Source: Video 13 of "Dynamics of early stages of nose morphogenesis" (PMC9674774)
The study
The author films living chicken embryos by time-lapse microscopy and measures tissue movement by particle imaging velocimetry, to ask how mechanical forces and early tissue geometry relate to formation of the nose, eyes and mouth.

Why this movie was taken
It provides the data for a figure analysing tissue movement in the head, around the brain vesicles and the lines visible on them. An untreated embryo, taken out of the egg, is filmed in white light at 4X in ventral view. There is no stain or fluorescence, so grey levels show only tissue contrast. Single panel, with no structure labels. The supplement gives a duration of 7 h; the frame interval is not stated and no clock is printed. Scale bar 400 µm.

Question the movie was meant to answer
How do the brain vesicles and neighbouring head tissues change in shape and position over time, and is the movement uniform across the head?

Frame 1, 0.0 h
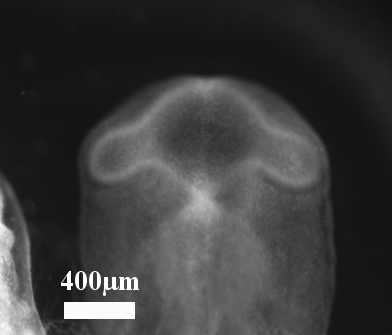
This is the head of a living chick embryo seen from its ventral side, with the forebrain still a hollow, fluid-filled epithelial tube. The neuroepithelium scatters light where its wall is seen edge-on, so a pale line traces the midline forebrain and the two optic vesicles bulging from its flanks, about 1.3 mm from tip to tip. A thin surface ectoderm encloses the brain; it lies close to the optic vesicle tips but stands off from the forebrain's anterolateral walls. In slightly younger chicks, the vesicles elongate without needing cell division or the ectoderm at their tips, through directional deformation of the forebrain wall (PMC9278851), and positive lumen pressure is thought to keep the brain in shape (PMC7618325). Contact with the ectoderm precedes lens formation and optic cup folding.

The vesicles are now broad, slightly swept-back lobes with only mildly narrowed bases and no visible cup or lens pit, suggesting roughly the 10–13 somite-stage range. The small notch at the anterior midline is probably the recently closed neuropore, as no open cleft between the folds is visible. The dense midline spot behind the forebrain probably marks where its floor meets the prechordal tissue, notochord tip and foregut, a possible anchor point. The paler tissue behind it is probably foregut with midbrain and hindbrain beneath.

The experiment asks whether brain, eyes and covering tissue move together or deform regionally; one frame cannot show this.

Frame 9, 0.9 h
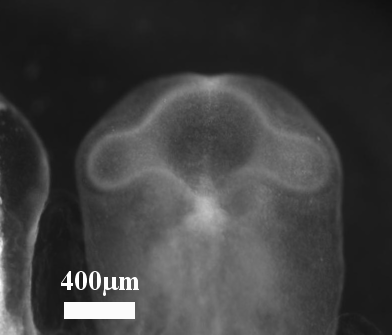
The head is enlarging mainly by stretching and swelling, and not evenly. The midline spot behind the forebrain lies roughly 10% farther from the anterior tip, while the optic vesicles' tip-to-tip span grows only about 4%, to nearly 1.4 mm. The vesicles look slightly fuller, but their bases have not clearly narrowed. Lumen pressure with neuroepithelial growth could drive this, as could relaxation after explantation; slight tilt or a focus shift may add to the apparent lengthening.

The surface ectoderm is not simply following the brain. It bulges either side of the anterior midline and stands farther off the forebrain wall there, yet stays drawn in at the midline, so the notch is sharper. That fits a persisting neuropore attachment resisting expansion, though continuing closure would look similar. The ectoderm also keeps a narrow gap from the vesicle tips, and no lens pit or cup has formed.

Outside the head, the neighbouring tissue edge rounds up and advances mostly in the first 0.3 h, probably a cut extraembryonic membrane retracting.

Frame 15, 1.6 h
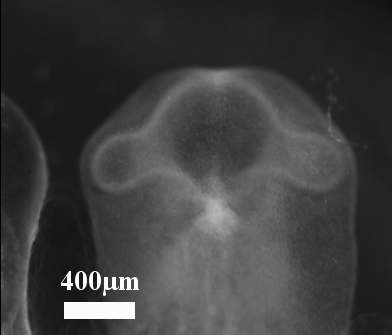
The head keeps expanding, and the largest displacement is in the forebrain ahead of the optic vesicles. Relative to the level of the vesicles, the anterior tip advances by some 30–40 µm, about 7–8%, while the dense midline spot falls back by only about 15–25 µm. Since that rear stretch is shorter, its proportional gain, about 5–10%, is similar, so tissue behind the vesicles is lengthening too. The vesicle span gains 4–5%, to roughly 1.4 mm. Most of that widening comes from the forebrain itself, which becomes rounder and carries the vesicles apart; their depth and bases hardly change, so the eyes are not yet pinching off.

The widening proceeds steadily, which favours lumen pressure with wall growth over a brief relaxation after explantation, though a slow change in tilt remains possible. The surface ectoderm spreads with the vesicle tips, while the head behind them widens by little more than 1% and so tapers more. The posterior tissue may be stiffer or less pressurised.

The midline notch persists but does not deepen, consistent with a maintained attachment. No cup or lens pit is visible.

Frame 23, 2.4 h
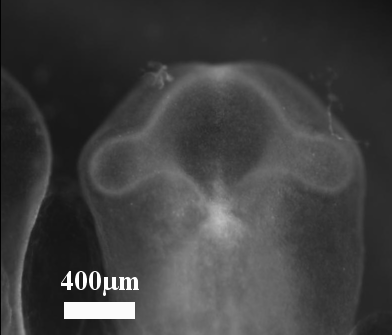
The forebrain is still expanding, and its body now does nearly all the widening. The distance between the inner angles of the optic vesicles grows by about 8%, while each lobe keeps its length and roughly its depth. The lobes are therefore carried apart, and their tip-to-tip span rises about 4% to roughly 1.5 mm without pinching at their bases. Continued, gradual change still favours lumen pressure with wall growth.

The head also lengthens on both sides of the vesicles. The anterior tip moves roughly 8–9% farther from vesicle level and the dense midline spot roughly 6–8%, so the spot is not yet a fixed point. The posterior forebrain walls now converge on it as a clearer funnel, as expected if the floor is tethered there while the vesicle swells, though tilt or focus could sharpen that outline.

The surface ectoderm widens with the lobes, but the head behind them hardly does, strengthening its taper. The ectoderm bulges slightly farther beside the persistent midline notch; no lens pit or cup is visible.

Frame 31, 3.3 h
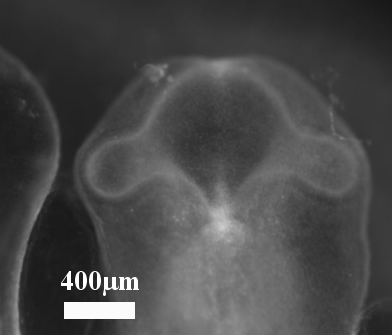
The forebrain is still swelling, but it is now lengthening more than widening. The anterior tip moves about 6–9% farther from vesicle level, the inner angles of the optic vesicles separate by only about 4%, and the tip-to-tip span gains roughly 2–3%, to just over 1.5 mm. The lobes keep their wide bases and deepen only slightly, so they are still being carried apart rather than pinched off.

Ahead of the vesicles the forebrain body broadens by nearly 10%, and its weakly scattering centre widens with it, as an enlarging lumen would. Its rear margins become straighter toward the midline spot, deepening the funnel. The spot recedes only slightly, by about 10–15 µm, consistent with the suspected anchor.

The surface ectoderm spreads with the vesicle tips and dips slightly behind them, as though draped over them. The midline notch deepens from about 15 to 25 µm, as its flanks advance farther than the midline.

The neighbouring tissue edge advances steadily toward the head, so early recoil of a cut membrane cannot explain all its movement.

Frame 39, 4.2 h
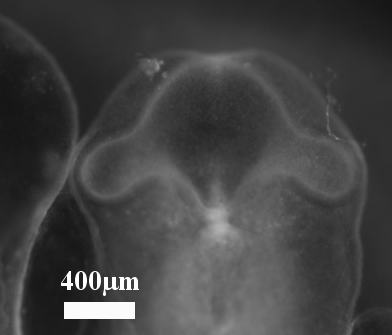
The forebrain keeps swelling, while the optic vesicles spread only slowly with it. Its anterior tip moves another 7–8% or so from vesicle level and the vesicles' inner angles separate by 3–4%, yet the tip-to-tip span gains only about 1–2%, about half the previous gain, to nearly 1.6 mm. The lobes therefore project very slightly less, perhaps because their bases are being drawn into the widening forebrain wall or the tips are turning out of the focal plane. Their necks have not narrowed, and no cup or lens pit is visible.

The neighbouring tissue reaches the surface ectoderm over one vesicle at about 4.0 h and presses along its anterolateral side. The vesicles were already spreading slowly before that, so contact cannot explain the slowdown, but it could load this eye asymmetrically from now on.

The midline spot resolves into a small anterior part at the funnel's apex and a broader posterior part. These may be the forebrain floor and the underlying foregut or notochord tip beginning to separate, though focus could contribute. The spot keeps its distance from vesicle level, consistent with anchorage.

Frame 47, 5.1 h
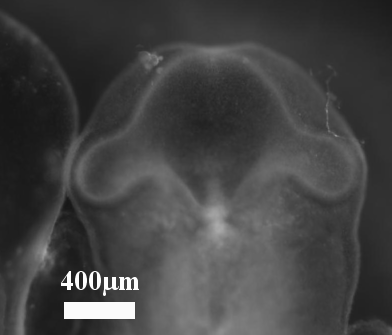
The forebrain keeps swelling mainly forward: its anterior tip moves another 5–7% or so from vesicle level, while the midline spot stays almost still, consistent with a held floor. The vesicles' inner angles separate by about 5%, and the span gains just under 2%, to about 1.6 mm, so the lobes go on spreading slowly as the forebrain between them widens.

Both lobe tips move outward from the midline spot by nearly equal amounts, only some 12–14 µm, so the neighbouring tissue neither holds back nor measurably pulls out the vesicle it touches. The ectoderm there flattens along a lengthening contact. The contact line itself hardly moves, while the neighbour's edge just behind it swings some 70–90 µm toward the head, so the neighbour is advancing rather than being pushed aside. The touched lobe ends slightly rearward of its partner, while the posterior recess deepens a little on both sides; a small rotation of the head would explain the asymmetry as well as contact would. Neither vesicle shows a cup or lens pit.

Farther back, the neighbour's edge gathers into a dense, ragged knot, probably a membrane buckling or contracting. The spot's posterior part narrows but stays distinct from the anterior part, as expected if two tissues are separating.

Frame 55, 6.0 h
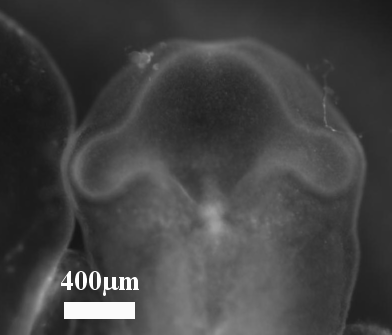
The forebrain's forward swelling has paused. Its anterior tip and the optic vesicles shift forward together by about 25 µm, so their spacing does not change; the midline spot moves forward about half as far and so falls some 10–20 µm farther behind the vesicles. The whole length from tip to spot changes by only about 1%. Most of the movement is therefore whole-head drift, perhaps with slight tilt. The forebrain's inner angles stop separating, and the tip-to-tip span gains only about 1%, staying near 1.6 mm. The vesicles keep their depth and broad necks, without a visible cup or lens pit. Lumen pressure may now be balanced by wall tension, or wall growth may have slowed; a small tilt could also hide lengthening.

The neighbouring tissue is more active. Its edge bulges toward the head behind the touching vesicle, extending the contact rearward, mainly after 5.6 h, while the ragged knot slides back and smooths into a taut-looking strand. This suggests a membrane unfolding or being stretched rather than buckling further, as the sheet continues to advance along the head's flank. The contacted vesicle shows no matching new deformation, so this load probably has little effect on its shape yet.

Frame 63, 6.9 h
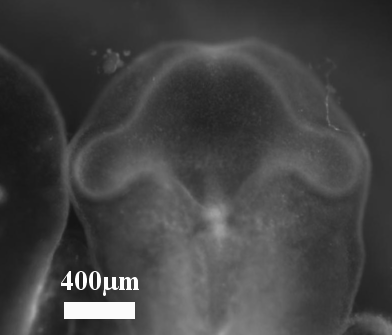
The forebrain has stopped lengthening: its anterior tip slips back by some 10–17 µm relative to the optic vesicles, the midline spot settles about 10 µm farther behind them, and the distance from tip to spot does not change. A second interval without growth in this length makes a real plateau more likely, though tilt could still hide lengthening. Slight widening continues, but now in the vesicles rather than the forebrain. Their inner angles stay equally far apart, while the tip-to-tip span gains just under 2%, to roughly 1.6 mm, so each lobe reaches about 10–15 µm farther out. Local growth or outward stretching of the lobes would do this, as would tips turning into the focal plane. The lobes keep their broad bases, without a visible cup or lens pit.

At the anterior midline, the ectodermal notch deepens from about 30 to 35 µm between two rounded shoulders, as expected if a midline attachment holds while the flanks bulge; final remodelling at the closed neuropore would look similar.

The neighbouring tissue now draws back. Its contact with the vesicle's ectoderm shortens from both ends, and the gap behind it widens, reversing the advance in the last note. The vesicle barely changes as this contact peels away, which supports the contact being a light load rather than a force shaping the eye.

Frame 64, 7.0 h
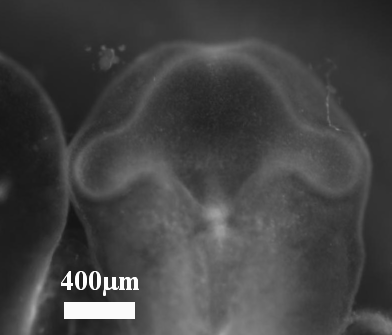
The head holds its shape over this last, very short interval. The forebrain outline, the optic vesicles (still about 1.6 mm from tip to tip) and the midline spot barely move, but even the earlier swelling would hardly show in so few minutes, so this does not test the plateau further. The vesicles end the movie broad-based, with no visible cup or lens pit.

Only the neighbouring tissue clearly moves. Its anterior shoulder retreats some 30–40 µm, and a speck within it shifts away from the head by a similar distance, so the sheet itself is probably sliding or slackening, continuing its withdrawal. Its contact with the vesicle's ectoderm persists, and the lobe beneath does not respond, which again suggests a weak load.

Across the movie, tissue movement was clearly non-uniform: the forebrain swelled forward and sideways, carrying the vesicles apart, while the midline spot and hind head lagged. Lumen pressure and anchorage fit this pattern but remain inferred.

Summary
The chick forebrain is a hollow epithelial vesicle, capped by surface ectoderm, with the optic vesicles as side lobes. Its wall shows as pale lines where it scatters light edge-on. From 0 to about 5 h the forebrain swelled steadily. Over the whole movie its tip moved roughly 50% farther from the level of the optic vesicles, whose inner angles separated by about a third. The lobes were mainly carried apart, from about 1.3 to 1.6 mm tip to tip, spreading more slowly after about 3 h. They also became 20–30% deeper, which single intervals hid, but their necks did not narrow and no cup or lens pit appeared. From about 5.1 h the forebrain neither lengthened nor widened at the vesicle bases, and the slight widening that remained was in the lobes themselves.

The midline spot, probably where the forebrain floor meets deeper midline tissue, moved less than the tip: about 90 µm back from vesicle level against 220 µm forward. Most of its retreat came before 3.3 h; it then stayed almost fixed until 5.1 h while the tip advanced. The posterior forebrain walls became a funnel converging on it, and from about 4 h it stayed split into two parts. The ectoderm bulged beside a midline notch that deepened from about 10 to 35 µm. Lumen pressure, wall growth and local anchorage would explain this together, but none was measured. In slightly younger chicks, vesicle elongation needs neither cell division nor the ectoderm at the tips (PMC9278851), so active wall deformation is another candidate.

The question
The movie answers the description clearly and the mechanism only partly. Movement is not uniform. Between 0.0 and 7.0 h the forebrain moves strongly forward and sideways relative to the optic vesicles. The head behind the vesicles widens by only about 10%, against 20–25% for the ectoderm at vesicle level. Behind the vesicles, the stretch up to the midline spot lengthens by nearly 40%, but from a much shorter start. The 0.0 and 1.6 h frames show early swelling on both sides of vesicle level, 4.2 h the widened forebrain and funnel, and 6.0 and 7.0 h the plateau in length. Whole-head drift is small and separable, but tilt and focus could alter apparent lengths. The author's caption points to ballooning of the brain vesicle and the start of a "nasal vesicle"; the anterior forebrain and the ectodermal shoulders beside the notch are probable candidates, though nothing is labelled. White-light outlines cannot distinguish pressure, growth and anchorage.

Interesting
1. The forebrain stops lengthening around 5–6 h, and its bases stop separating too, while the lobes still reach slightly outward. The tip-to-spot distance stays within about 1% from 5.1 h. Wall tension may have come to balance pressure, or growth may have moved to the lobes, or culture may be failing. Confidence is moderate that the plateau is real, low on its cause. Side-view imaging, lumen pressure recording and mitotic labelling would test it.

2. A fine strand apparently stuck to the ectoderm over one vesicle drifts some 30 µm toward the midline spot from 1.6 to 7.0 h, while that vesicle's tip moves about 80 µm outward. The brain may slide beneath its ectoderm, which matters for lens positioning. Confidence is low, because the strand's attachment is unknown. Dye spots on ectoderm and neuroepithelium would settle it.

3. The neighbouring tissue presses on one vesicle from about 4.0 h, yet both lobes move outward by similar amounts afterwards and end within about 10 µm of the same distance from the midline spot. Outside contact probably loads the eye only weakly. Confidence is moderate. Removing the neighbour, or pressing with a calibrated probe, would test this.

